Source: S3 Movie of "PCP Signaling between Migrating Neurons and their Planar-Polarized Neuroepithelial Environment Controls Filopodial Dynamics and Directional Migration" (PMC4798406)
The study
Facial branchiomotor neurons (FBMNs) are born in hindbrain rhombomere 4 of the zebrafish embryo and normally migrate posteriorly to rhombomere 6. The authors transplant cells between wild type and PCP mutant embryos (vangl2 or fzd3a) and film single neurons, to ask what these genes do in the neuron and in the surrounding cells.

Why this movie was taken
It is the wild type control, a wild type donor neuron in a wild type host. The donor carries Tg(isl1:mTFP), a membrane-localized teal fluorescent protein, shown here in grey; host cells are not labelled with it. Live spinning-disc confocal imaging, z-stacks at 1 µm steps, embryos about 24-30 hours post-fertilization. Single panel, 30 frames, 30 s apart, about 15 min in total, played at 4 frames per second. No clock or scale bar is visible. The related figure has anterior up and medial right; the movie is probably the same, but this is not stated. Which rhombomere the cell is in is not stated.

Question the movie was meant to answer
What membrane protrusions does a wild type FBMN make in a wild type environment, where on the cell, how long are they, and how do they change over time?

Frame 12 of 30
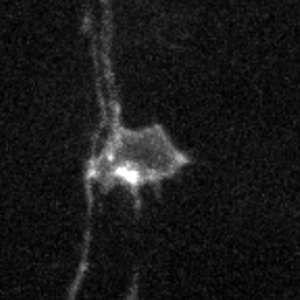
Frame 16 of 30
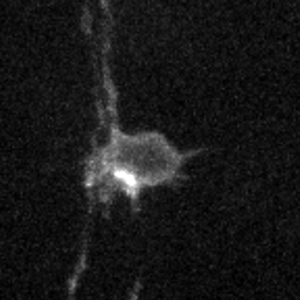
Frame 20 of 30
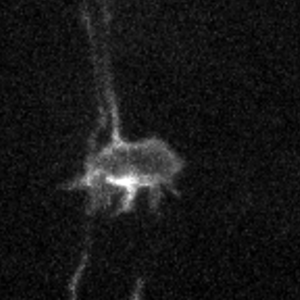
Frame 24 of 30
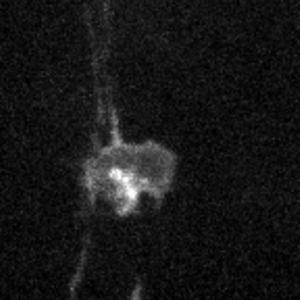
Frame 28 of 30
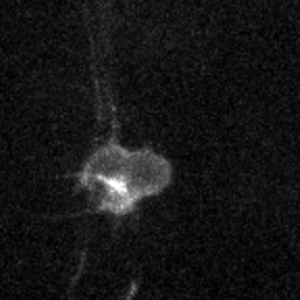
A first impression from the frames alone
The body seems to pivot about a tethered axon base rather than translate as a whole. Seen: the axon base moves posteriorly between frames 12 and 25, but during frames 28-30 it is drawn anteriorly into a point and ends much nearer its starting level. The medial anterior edge ends far more posterior. The summary's shift of about a third of the soma depth therefore describes the medial body better than the axon base. Inference: the axon may be under tension and act as an elastic tether, so the medial body swings posteriorly and laterally around it. This also offers a mechanical reading of the angular soma at the end. Rotation in depth is a rival explanation.

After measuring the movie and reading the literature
Migrating neuron's axon base travels with its body
In one migrating zebrafish motor neuron that seemed to swing around a fixed axon base, measurement shows the axon base moving back with the cell body, with only a small late tilt of the body as the axon fades from view.

The decisive tests, tracking in 3D stacks and cutting the axon, cannot be run on this single 2D movie of one cell. Axon tension is therefore untested. What can be tested is the motion.

A facial branchiomotor neuron normally migrates posteriorly while its axon trails to its exit in rhombomere 4. The first reader proposed that this wild type cell swings about a tethered axon base. Two parts of what was seen are correct: the base moves posteriorly in mid-movie, and the anterior outline ends as a sloping cone. The return of the base is not. It lies at 125-127 px in frames 10-13, 147.7 in frame 28 and 146.0 in frame 30: a reversal of 1.7 px of about 21, within earlier reversals of up to 3 px.

A pivot predicts how the whole outline moves. In 30 of 30 frame-pair fits of this cell, translation beats rotation about the base (overlap 0.71-0.81 against 0.49-0.62). These fits share frames and are not independent cells. Synthetic pivots, and rotations added to a shift, are recovered within about a degree.

Some measurements go the other way. A template on the medial shoulder moves 31 px against 12 at the base, though the medial end is also retracting. Several fits to frames 29-30 return 7-14 degrees of rotation; across all fits the angle ranges from -8 to +14 with a median near zero. The distance of the medial edge behind the base stays within 2.6 px through frame 27, then reaches 8.1 px in frame 30; the 4.8 px change over frames 28-30 exceeds any earlier two-frame change (2.9). A late tilt is thus seen. Its cause is not.

It need not be tension. From about frame 19 the soma opens laterally under the axon, turning a corner attachment into a mid-edge one, as in the wild type r5/r6 cell of S6 Fig. Axon signal just above the soma falls from 96 to 29 between frames 12 and 30 and the medial margin dims while the soma interior brightens, so a shift in depth is likely to contribute, although one lower fibre does not fade.

None of five other movies shows a pivot by eye, but none offers a comparable moving cell. The paper's Fig 6, S7, S8 and Fig 7 treat filopodia or cell identity; its text mentions a trailing axon. PMC2857861 already describes these neurons as appearing to rappel, playing out axons behind them. In this cell the pivot is not supported; a slight drag in the last three frames cannot be excluded.

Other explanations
1. Pivot about a tethered, stationary base. For: late tilt; shoulder template moves more than base. Against: base moves about 20 px by margin and 12 px by template; pivot loses 30 of 30 fits; posterior margin also moves posteriorly. About 3%.
2. Late weak drag at the axon junction, added to translation. For: edge-minus-base rises to 8.1 px in frame 30, a 4.8 px change against 2.9 at most before; base reverses 1.7 px while the edge advances. Against: three frames; a 1.7 px reversal is within earlier reversals (3.0); axon signal falls to 26-29; no force measured. About 12%.
3. Rotation or shift in depth. For: axons, left fibre and medial margin fade while the soma interior brightens, which uniform bleaching would not give. Against: the lower stub does not fade, so focus does not change uniformly. About 50% as a contributor to the late shape; under 10% as sole cause of the shift.
4. Shape change: retraction of the medial end (right extreme 186->171) and filling of the lateral part lower any fixed medial column. Likely contributes to the late tilt. It does not need tension.
5. Stage drift. Against: stub stays at x 131-137; its upper end is noisy, with no posterior trend. About 5%.

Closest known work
Nearest: PMC2857861 (opened at passages): zebrafish FBMNs move in an amoeboid manner and 'appear to rappel down the hindbrain, playing out their axons behind them'. Same cells, trailing axon and soma deformation; slower imaging, no base-versus-soma measurement in those passages. What is left as new here: only a two-dimensional measurement in one cell and an unexplained tilt over three frames.
PMC5561127 (opened at passages): zebrafish olfactory somata move away from anchored axon tips; laser-cut axons did not stop lateral soma movement. Different neuron; the axon tip, not the base, is fixed.
PMC5055392 (opened at passages): FBMN migration and cadherin-2; cites ablation of the pioneer neuron or its trailing axon impairing followers. Guidance, not tension on the soma.
PMC7490296 (search listing only): review of forces in neuronal migration.

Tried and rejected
Principal-axis angle: jitters with filopodia, no sustained turn. Slope of the anterior edge: -2 to 17 degrees before frame 14, so the final 14 degrees is not distinctive. Free rotation angle in outline fits: recovers synthetic angles but ranges -8 to +14 degrees on the real cell, so no angle is claimed. First segmentations included the axon in some frames; their centroids were not used. Base detection failed in frames 13-14 at low thresholds; a check uses 0.5-0.7 without that failure. Axon node, base and distal end in S5 all shift anteriorly by 27-35 px, mostly field drift. S2 base template wandered and was discarded. S1 and S4 could not be viewed. Physical scale not used: bars in Fig 6 and S6 Fig imply different cell sizes.

